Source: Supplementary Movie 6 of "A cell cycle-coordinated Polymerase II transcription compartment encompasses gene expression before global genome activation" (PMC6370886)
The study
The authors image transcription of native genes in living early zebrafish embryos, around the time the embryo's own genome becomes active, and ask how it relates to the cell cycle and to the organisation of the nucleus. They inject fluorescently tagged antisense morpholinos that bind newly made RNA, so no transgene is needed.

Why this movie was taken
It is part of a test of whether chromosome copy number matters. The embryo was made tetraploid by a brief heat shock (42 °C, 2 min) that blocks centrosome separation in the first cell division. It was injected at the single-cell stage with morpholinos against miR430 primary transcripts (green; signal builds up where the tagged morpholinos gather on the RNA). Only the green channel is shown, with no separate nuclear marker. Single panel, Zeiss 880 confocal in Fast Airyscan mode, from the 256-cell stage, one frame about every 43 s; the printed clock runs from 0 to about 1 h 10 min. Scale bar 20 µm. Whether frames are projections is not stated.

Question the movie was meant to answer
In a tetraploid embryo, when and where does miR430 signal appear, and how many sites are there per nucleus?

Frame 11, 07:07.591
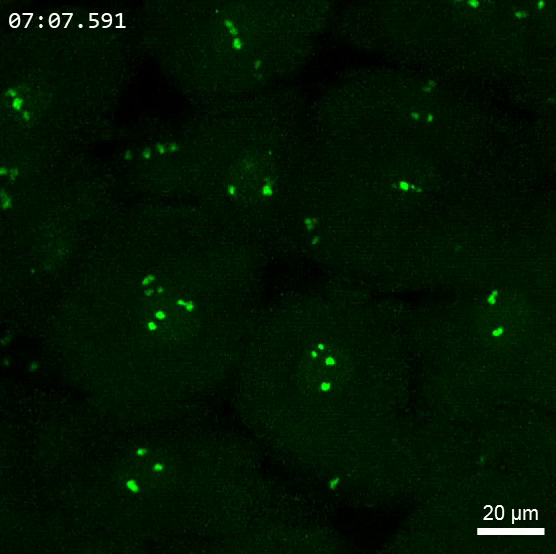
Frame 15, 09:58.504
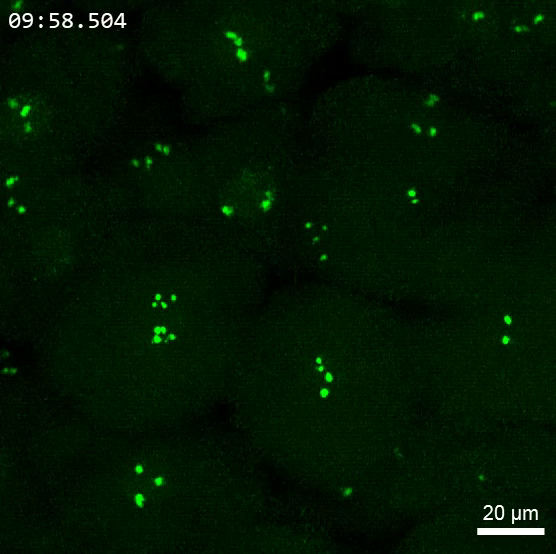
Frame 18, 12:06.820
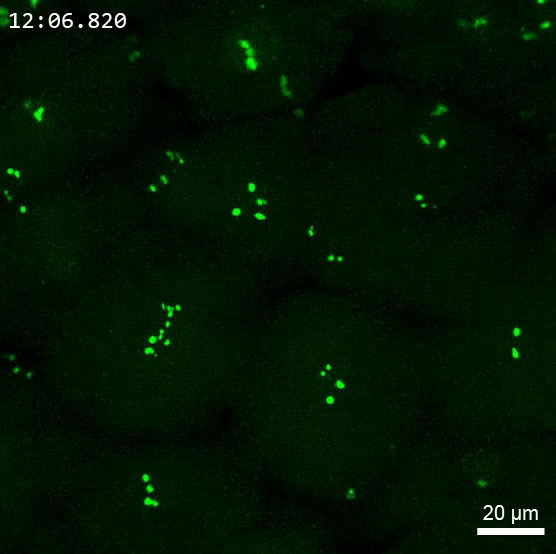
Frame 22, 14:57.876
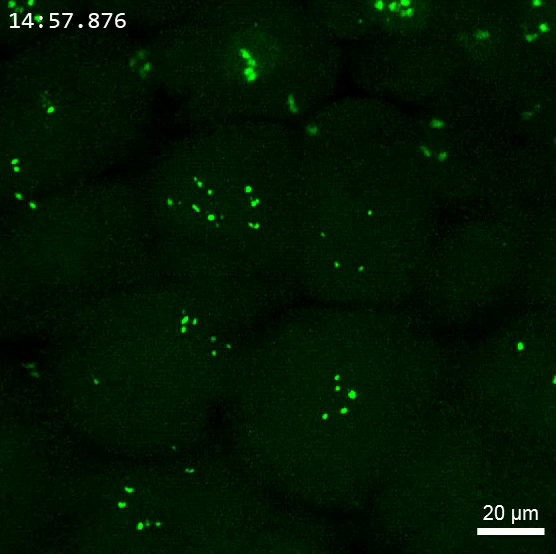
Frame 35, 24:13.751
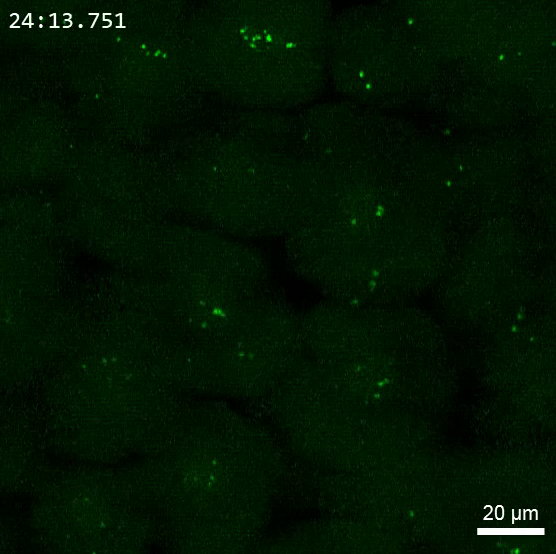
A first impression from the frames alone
A long interphase alone does not produce RNA dispersal: the slow first-wave cell still carries compact foci into mitosis. Seen in frames: the top cell keeps large foci and a halo for roughly 16-17 min, then loses its halo while its RNA is still compact, and that RNA breaks into about ten dots at 23:31-24:13. The upper-left nucleus of the next wave shows foci for a similar time (about 16 min), but its foci dissolve into strands while its halo brightens before fading. Inference: interphase length alone, the explanation offered in the summary, does not account for the difference. Cycle number, falling cell size, or maturing RNA processing, export or termination would fit better. This is one cell against a few, in one embryo, and interphase start is read from the foci.

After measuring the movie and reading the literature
Slow early nucleus keeps RNA clumps into division
In one tetraploid zebrafish embryo, 1 of 5 early nuclei measured had a long interphase, and it carried tight clumps of new miR430 RNA into division, whereas all 6 later nuclei measured with interphases of 15 minutes or more had lost most of theirs; one cell cannot say why.

The tests that would settle this, 3D tracking with histone, envelope and replication markers and an early cycle slowed by Chk1, cannot be run on these files. What follows is one early nucleus against a few later ones, with the cause untested.

In early zebrafish nuclei, miR430 RNA gathers at its gene sites and is then either carried into mitosis as clumps or released into the nucleoplasm. Of five first-wave nuclei scored in the tetraploid movie, only one, the top cell, had a long interphase. Its foci appear just after an apparent mitotic dot and its halo is lost 17-18 min later, with 0.62-0.64 of peak focus signal still clumped. The RNA then splits into about ten dots. All six later nuclei with interphases of 15 min or more held 0.33 or less at halo loss, among them the upper-left nucleus (17 min, 0.15). So the first reader's observation holds, and long duration did not by itself produce release in this cell. Saturation and repeated frames do not explain it.

Several measurements narrow the claim. The upper-left nucleus lost most of its focus signal in its last 2-3 min, and a few dim dots survived. Within the second wave, longer interphase does go with less retained RNA. Compared at equal age, 17 min after onset, two of five later nuclei still in interphase held more than the early cell and three held less. Against my own preferred reading, variable timing of release, the early cell was the slowest of eight to reach half of peak (19.2 min against 12.1-18.5).

Diploid Movie 3 is a partial repeat, one of four movies opened. Two slow nuclei took about 18-20 min to reach half of peak, longer than five of five next-wave nuclei. But two of those five retained more at the last halo frame than either slow nucleus, so mitotic retention does not separate them. Faster release in later cycles is therefore possible but not shown; cycle number was never counted, and an extended S phase or an abnormal heat-shocked cell remains open.

The source paper, the only paper opened, already reports signal persisting into prophase and metaphase and its length tracking S phase with wide scatter. Its tetraploid panels show only DNA content, foci counts and timing. It does not compare clumped with released RNA. Related papers were seen only as search results, so novelty against them is unknown. This is a real single-cell contrast of modest interest.

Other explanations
1. Release becomes faster in later cycles, through cycle number or maturing processing, export or termination (about 25%). For: G against 6 of 6 later long-interphase nuclei at halo loss; time to half of peak longest in all 3 slow early nuclei of two embryos, against 7 later nuclei in Movie 6 and 5 in Movie 3. Against: the three slow nuclei were picked after the fact; their half-peak time falls around mitosis, so it is tied to interphase length; j and t are nearly as slow; Movie 3 retention overlaps; cycle numbers were not counted.
2. A different make-up of the long interphase, such as prolonged S phase with transcription still on, or an abnormal cell of the heat-shocked embryo (about 17%). For: G's focus signal stays at 53-57k through frames 19-29 and its mitotic dots lie in about three groups. Against or untested: no replication or chromosome marker; the two Movie 3 nuclei are from a diploid embryo.
3. Cell size (below 4%). Both cells look about 40 µm across, a rough reading from checks.
4. Focus, saturation or tracking artefact (below 4%). Compact foci are seen directly, and a's halo brightens as its foci fade.

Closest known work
The only paper opened is the source, PMC6370886. Same: miR430 foci carried into mitosis, length tied to S phase, wide cell-to-cell scatter, compartment disintegrating within a cycle. Left as new: only the contrast of clumped against released RNA at halo loss between one slow early nucleus and later nuclei of similar interphase. Seen as search results only, NOT opened: PMC9667882 (Drosophila, Pol II clusters early in interphase, then disperses as nascent transcripts accumulate); PMC7921102 (zebrafish, RNA build-up forms transcription pockets); PMC11021188 and PMC12224900 (transcription bodies in embryos); PMC6803375 (H3K27ac and miR-430 foci, 64 to 1k cells). Whether any of these describes release before mitosis was not checked, so novelty against them is unknown.

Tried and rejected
The first tracker slipped to neighbours for r and t and mis-scored h (halo loss at frame 68); the high retention it gave r and t was set aside after montages and re-measurement on hand-set positions. The r measurements disagree: about 0.6 of peak at frame 96 in a check, 0.41 in a check. A check's halo loss for a (frame 57) was rejected because of missing halo values, and its half-peak time for g (10.7 min) because of a brief tracking dip; the statement in my earlier draft that half-peak times start at 11 min is corrected to 12.1. A regression predicting 0.45 for G against 0.81 seen includes h and is not used. The neighbouring slow first-wave cell J (foci from frames 17-18, compact dots by frame 34) has too weak a halo to score; a may be its daughter. Also unscored for halo loss: q and r, still in interphase at the end. Nuclei k (0.17 at 11.4 min) and l (0.73 at 13.5 min) show retention varies at similar lengths. In Movie 3, w4 divided before dispersing and w7 was unfinished, so both were left out of the five.

